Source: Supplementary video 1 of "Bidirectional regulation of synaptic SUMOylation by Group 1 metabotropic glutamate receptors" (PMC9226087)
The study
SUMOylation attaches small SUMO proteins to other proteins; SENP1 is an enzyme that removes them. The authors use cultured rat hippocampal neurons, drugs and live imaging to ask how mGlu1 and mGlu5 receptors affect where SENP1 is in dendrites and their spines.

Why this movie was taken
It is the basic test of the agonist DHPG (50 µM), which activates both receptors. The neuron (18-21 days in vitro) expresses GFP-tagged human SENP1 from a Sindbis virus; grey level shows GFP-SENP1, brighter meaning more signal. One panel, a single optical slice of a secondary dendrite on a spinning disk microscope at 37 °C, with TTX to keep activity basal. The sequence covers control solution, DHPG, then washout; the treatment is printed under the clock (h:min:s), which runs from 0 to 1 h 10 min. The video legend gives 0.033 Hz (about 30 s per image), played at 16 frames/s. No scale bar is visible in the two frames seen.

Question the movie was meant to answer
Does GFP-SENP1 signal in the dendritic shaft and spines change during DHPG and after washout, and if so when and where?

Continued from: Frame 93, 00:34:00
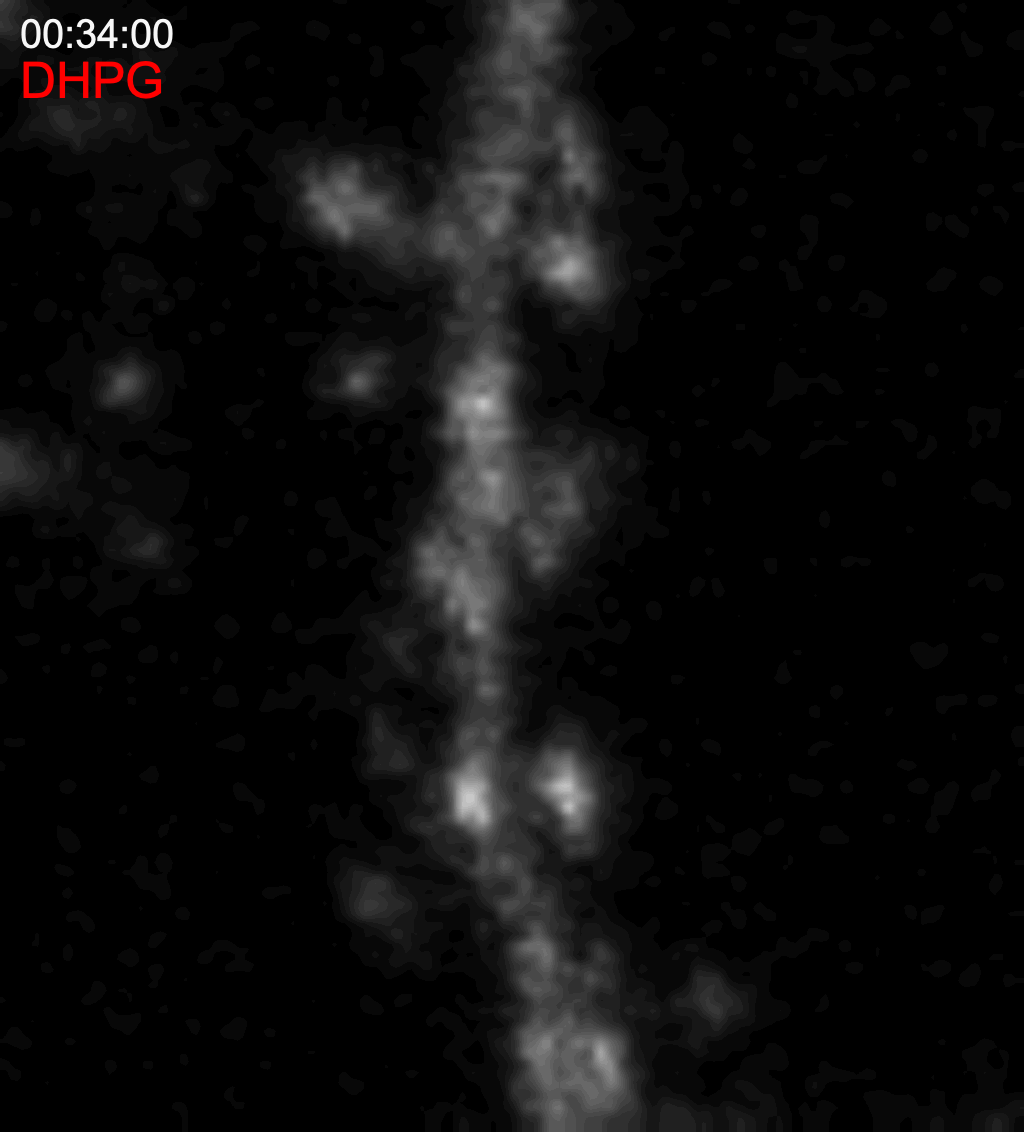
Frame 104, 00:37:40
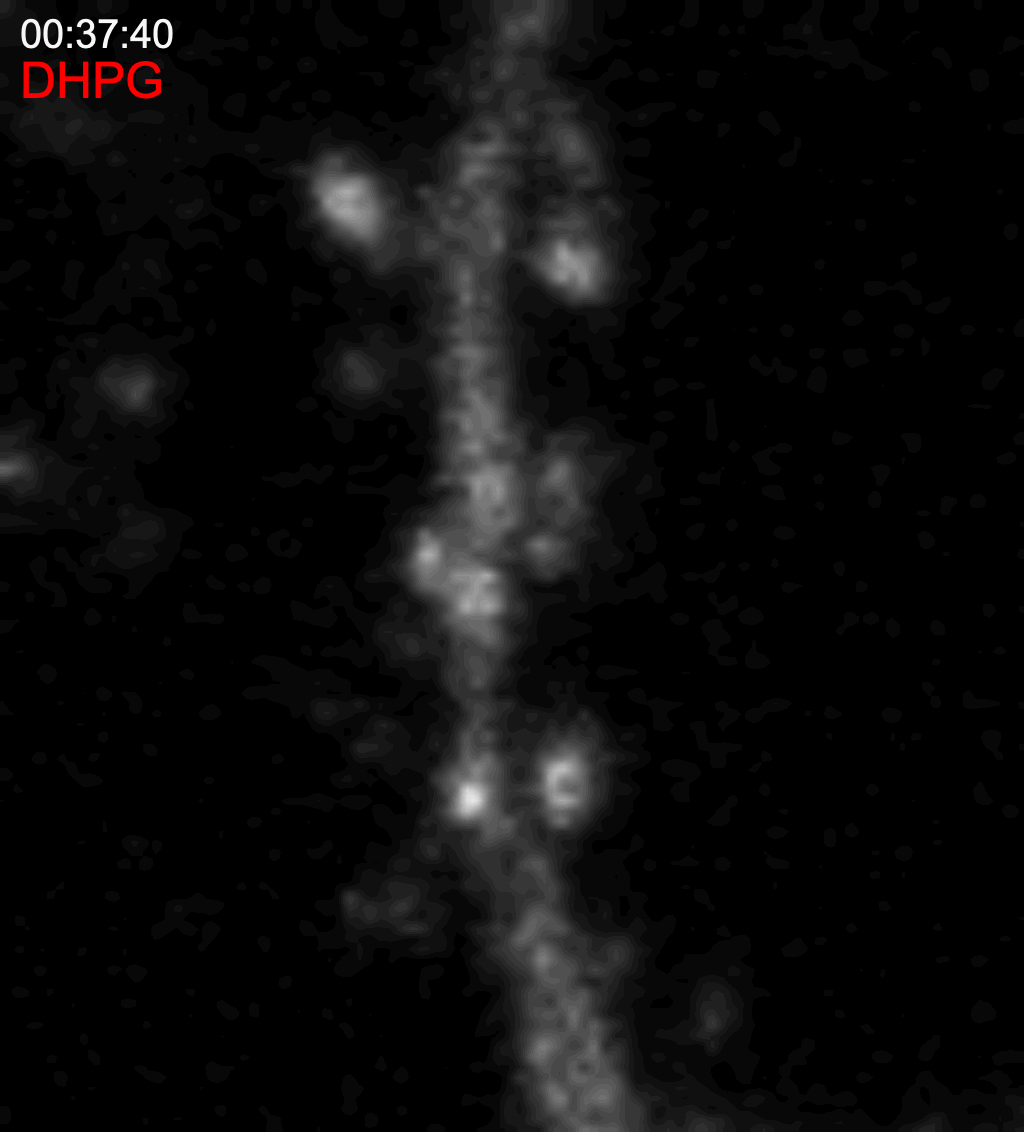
Nearly 28 minutes into DHPG, the dendrite still holds SENP1 at the upper right spine, lower right spine and shaft-edge spot, and the upper left head is now joining them. That head gains step by step from about 35:20 and is brightest and most compact at 37:20 to 37:40, about twice its control level, as its neck fades. A rise spread over more than two minutes suits SENP1 building up in the head better than a single focus jump, although slow movement into the slice could look similar.

The lower right spine surges between about 34:20 and 36:20, then falls back but stays enriched, so its pool is still exchanging or shifting in and out of focus. The mid-shaft bulge separates from the shaft again by 34:40 and stays distinct to 37:40, so its earlier blending was not a lasting loss of enzyme. A stubby protrusion has little neck to slow exchange, so its enrichment would suit local binding. The small head below the upper left spine fades by 36:00 with only a brief return at 37:00, so its earlier gain did not last. Accumulation under mGlu1/5 signalling therefore still looks spine-specific, with the shaft remaining filled.

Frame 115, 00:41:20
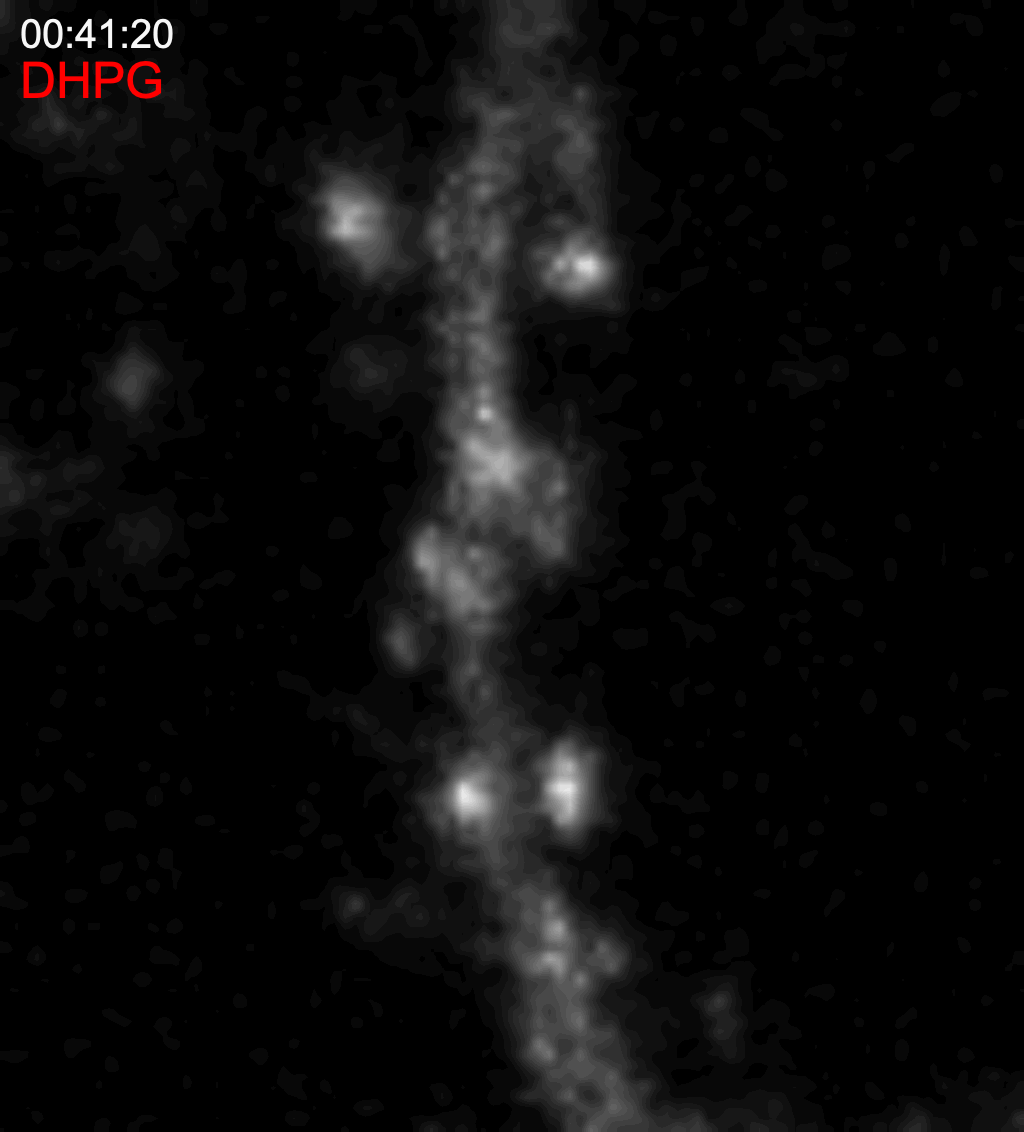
About 31 minutes into DHPG, the dendrite still holds SENP1 at the same spines, and the upper left head is now clearly one of them. It stays at more than twice its control level through the whole interval, flickering only slightly around 39:20 to 40:00. That would suit enzyme being held or steadily replaced there, although this head has reversed before. The upper right spine, lower right spine and shaft-edge spot persist, and the lower right spine is bright and elongated at the end.

The mid-shaft is less stable. The broad, faint protrusion on its right, which has been slowly brightening, goes from two lobes to one mass touching the shaft, while the adjacent shaft strengthens from about 38:20. Actin-driven spine remodelling could bring them together, so this need not mean SENP1 moved between compartments. A small protrusion below the left bulge becomes more distinct, possibly by entering the optical slice. The shaft remains filled, so accumulation under mGlu1/5 signalling still appears local; washout will test whether it depends on the agonist.

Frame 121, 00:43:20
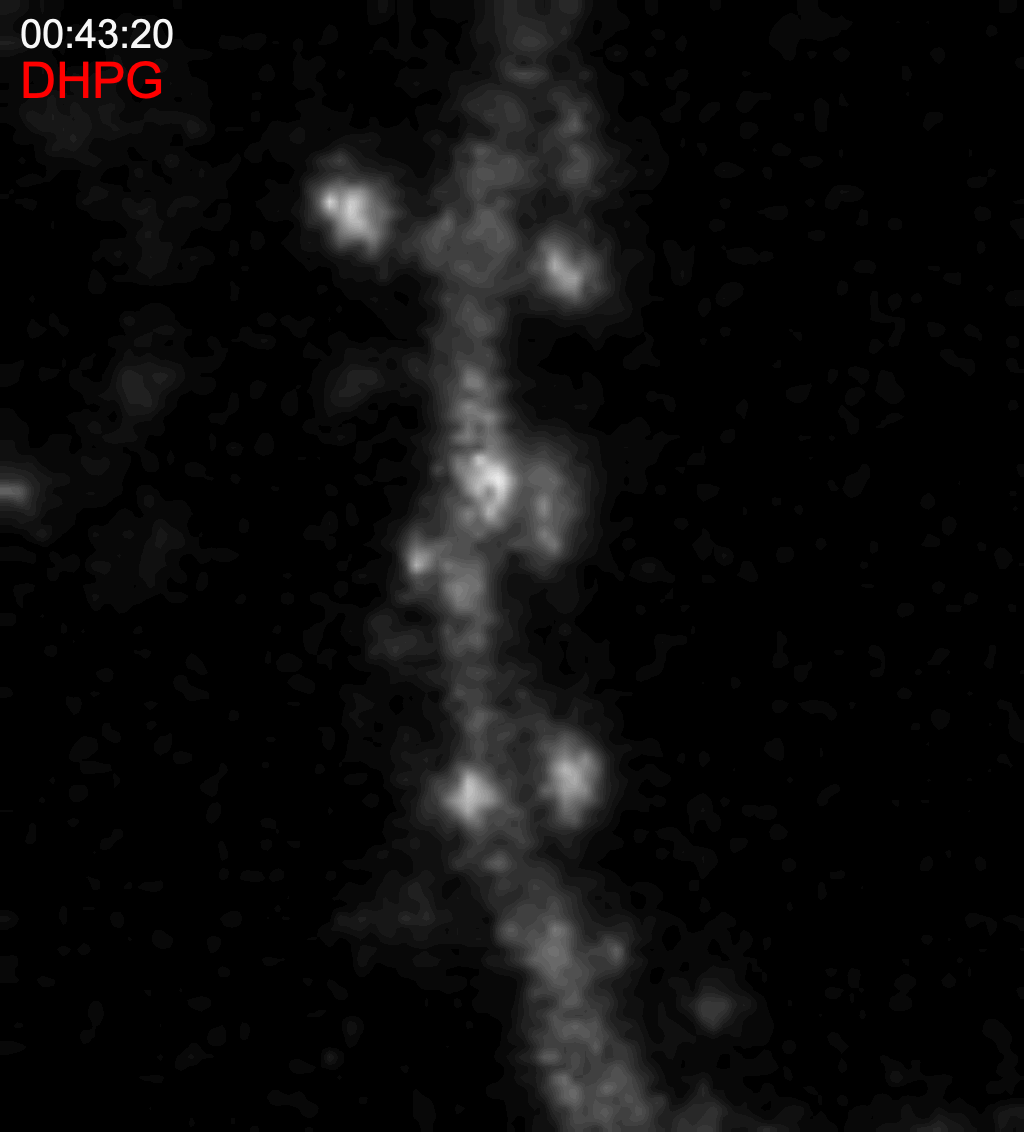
About 33 minutes into DHPG, the neuron now holds SENP1 most steadily in the upper left spine: its head stays bright throughout and becomes rounder and more compact from about 42:20. With the gain already seen at 37:40, this head has now stayed enriched for over five minutes, longer than its earlier reversals, which favours enzyme held or continually replaced there over a brief focus shift. The upper right and lower right spines soften slightly but remain enriched, and the shaft-edge spot persists.

The mid-shaft strengthening from about 39:20 condenses into a bright spot by 41:40, weakens at 43:00 and is compact again at 43:20. It may be a local SENP1 cluster or a spine lying over the shaft. The protrusion on its right separates again by the end, so their contact was reversible, consistent with spine motility. Below the left bulge, the small protrusion fades only at 43:20. The shaft remains filled, so any mGlu1/5-driven retention is still local.

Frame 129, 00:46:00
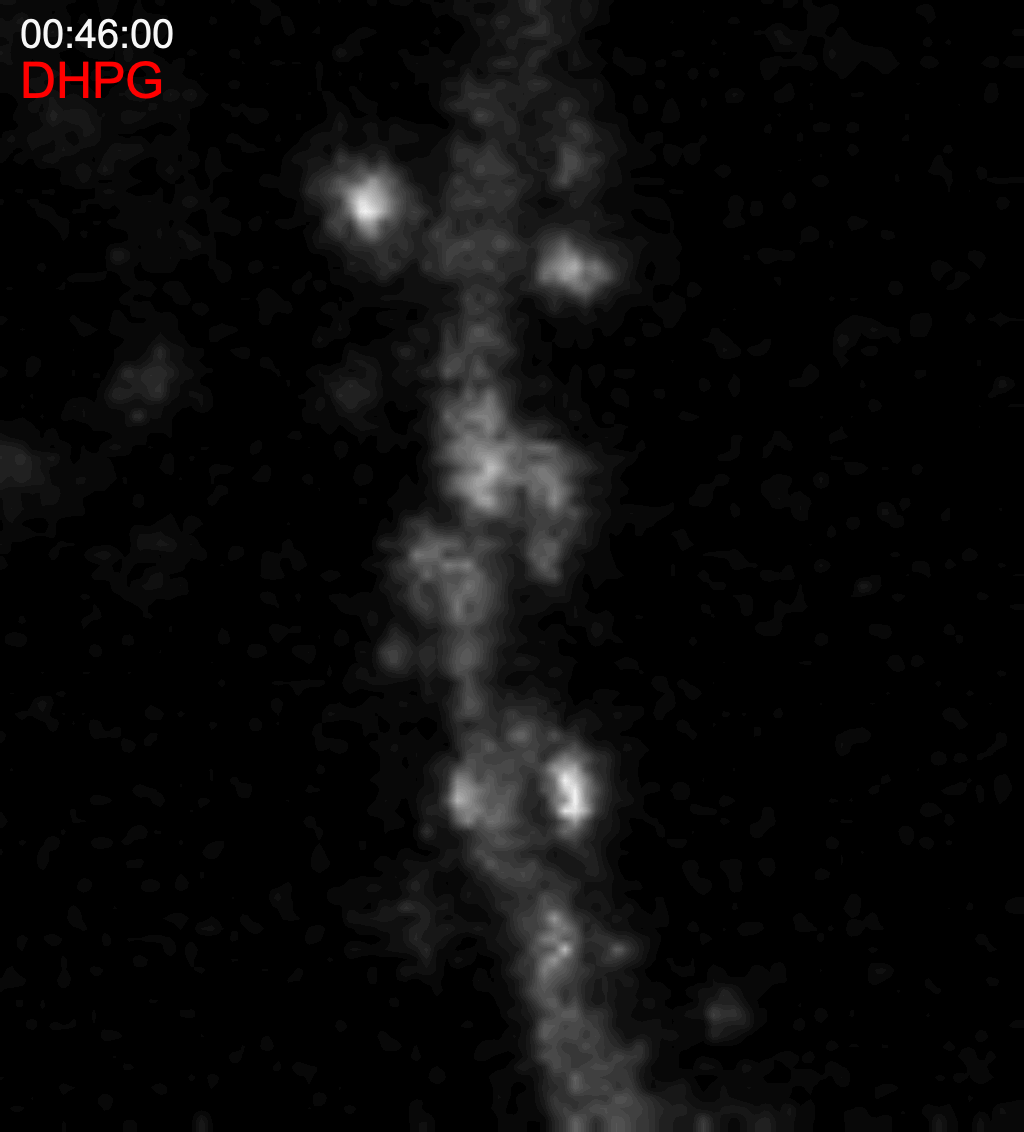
About 36 minutes into DHPG, the neuron keeps SENP1 concentrated in its well-separated spine heads while the mid-shaft pool loosens. The upper left head stays bright throughout at about two and a half times its control level, extending its enrichment past eight minutes and no longer clearly rising, as if entry and exit were near balance. The upper right spine also persists despite flicker. The lower right spine strengthens from about 44:20, flickers, and is brightest and most sharply outlined at 46:00. Continued binding or steady replacement in these heads fits retention under mGlu1/5 signalling.

The mid-shaft spot spreads by 43:40, partly regathers at 45:00 and is broad again at 46:00. This weakens the idea of a stable SENP1 cluster there; mobile enzyme or a spine shifting over the shaft is more likely. The left bulge also broadens into the shaft, and the protrusion opposite touches it, partly separates at 45:40 and rejoins, probably through spine motility. The shaft-edge spot dims late. The upper shaft looks fainter at 46:00, but one time point cannot establish that SENP1 has moved into spines.

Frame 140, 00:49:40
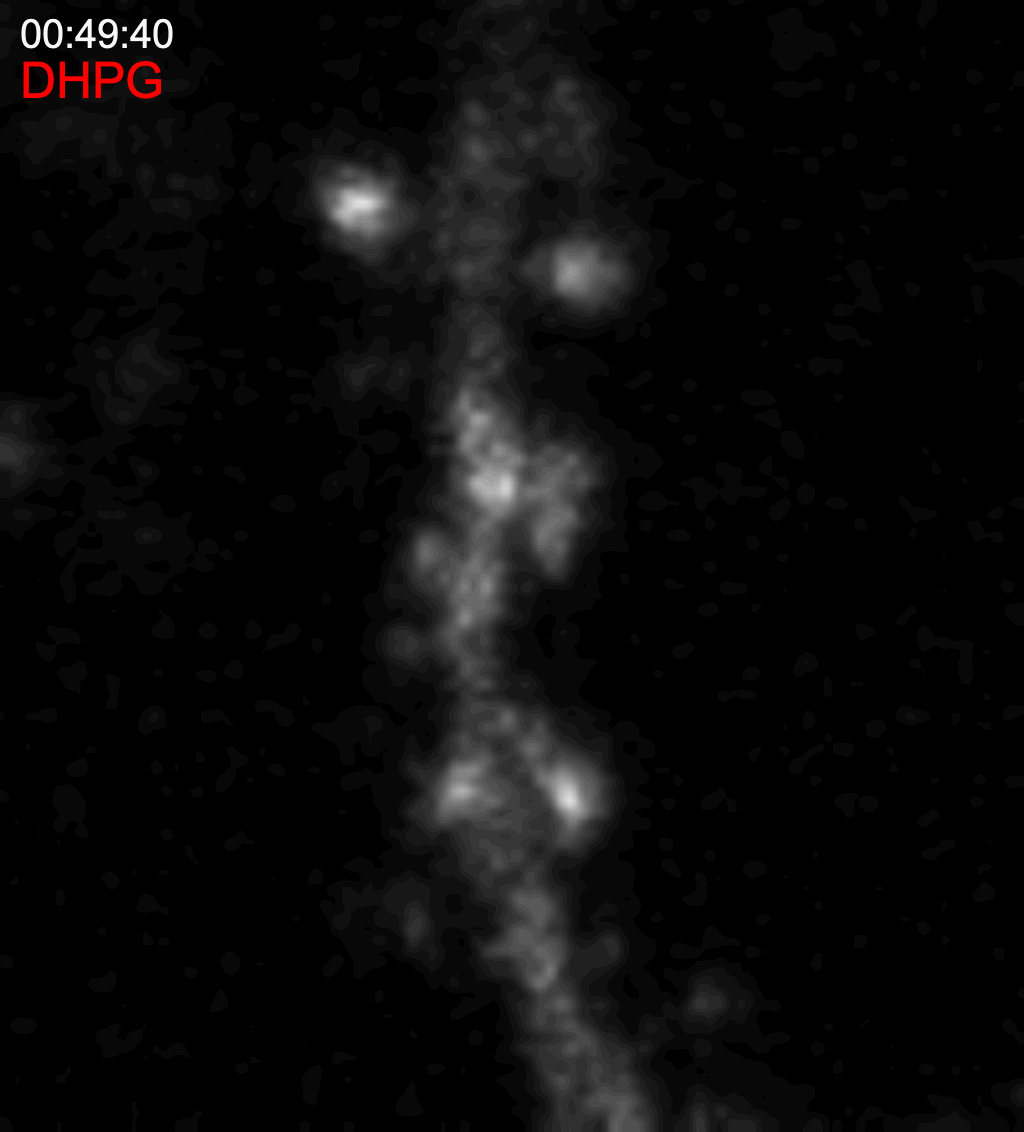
About 39 minutes into DHPG, the neuron still holds SENP1 in its established spine heads. The upper left head stays bright while changing shape, extending a strong enrichment present since about 37:40 to 12 minutes, with one brief softening. Free enzyme would normally exchange through a neck much faster, so binding or steady replacement is likely, though a stable focus could also contribute. The lower right spine peaks at 47:40, at about twice its control level, then fluctuates below that peak but remains enriched. The upper right head persists but drifts lower from about 48 min and is softer and rounder at 49:40.

The mid-shaft spot regathers at 47:00, spreads at 48:00 and is compact again by 49:00 to 49:40. Its repeated return to the same place makes a recurrent binding site or an overlying spine likelier than the purely mobile pool suggested earlier. The protrusion beside it separates, then nearly touches the shaft again, consistent with spine motility. The upper shaft remains faint but filled, so bulk transfer into spines is still unproven.

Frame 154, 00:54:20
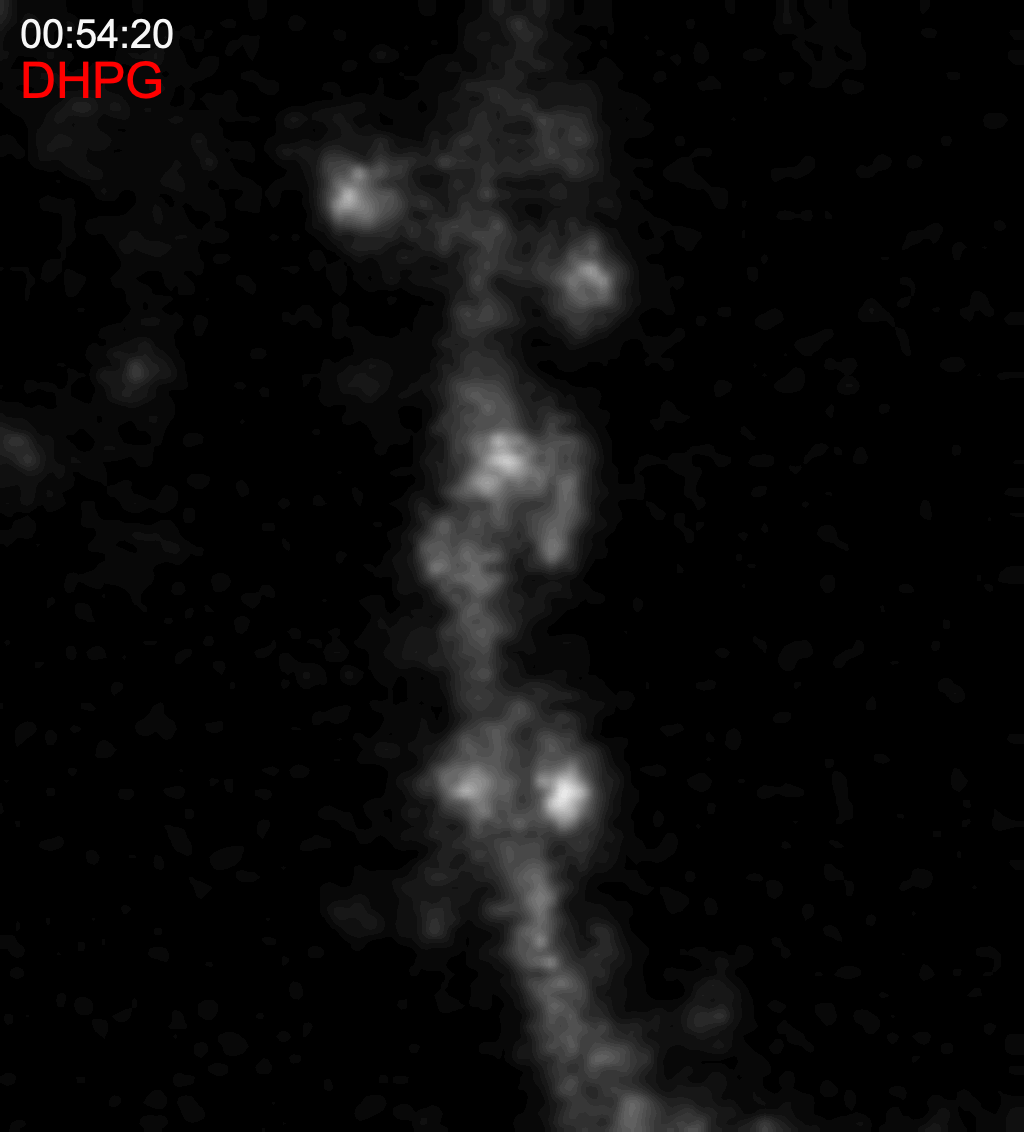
About 44 minutes into DHPG, the dendrite still holds SENP1 in the same spines, but the upper left head begins to lose some of its advantage. It stays bright to about 52:00, then softens, rebounds briefly at 53:20 and is dimmer and less compact at 54:20, though still above the adjacent shaft. The agonist is still present, so washout cannot explain this. Receptor desensitization, common with prolonged DHPG, could shorten SENP1 binding, but the lower right spine is at its strongest so far from about 52:40 to 54:20, so a change in the upper left head's shape or focus is at least as likely. The upper right head remains enriched at its softer level, and the shaft-edge spot persists.

The mid-shaft spot spreads around 51 to 52 min, then regathers strongly at 53:20 to 54:00, continuing its cycle of loosening and returning to the same place. The protrusion beside it brightens and meets the shaft at its upper end by 53:40, probably through actin-driven motility. The upper shaft is thinner and fainter but not empty, so no bulk transfer is evident.

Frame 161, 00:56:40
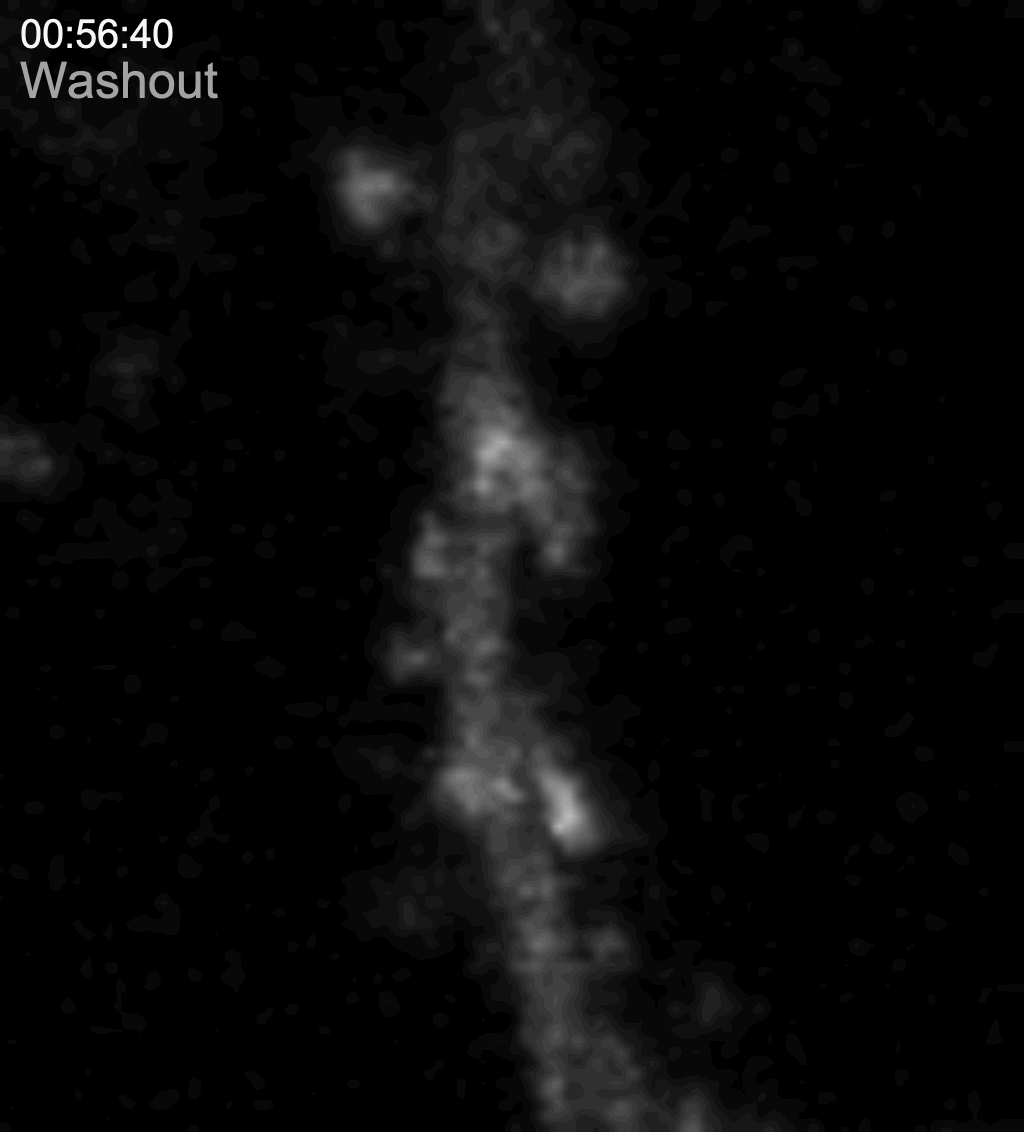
Washout begins about 55:20, and the neuron's SENP1 signal drops almost at once in several spines. The upper left head is bright and compact again at 54:40, so its dimming at 54:20 was brief and gives little support to receptor desensitization. It slips at 55:00, loses about a quarter more in the single 20-second step into washout, and then stays low. The upper right head softens to a broad, faint patch by 56:40. The lower right spine remains the brightest site but weakens and becomes elongated.

Without agonist, fading Gq and protein kinase C signalling could let bound SENP1 detach and leave through the necks. However, so sudden a fall leaves little time for kinase signalling to decay, and the mid-shaft spot and upper shaft weaken with the spines, so this is not a spine-to-shaft transfer. The small protrusion below the left bulge emerges from 56:00 as other structures fade, which suggests that solution exchange shifted the optical slice. Loss of agonist-dependent retention is possible but needs a sustained decline to support it.

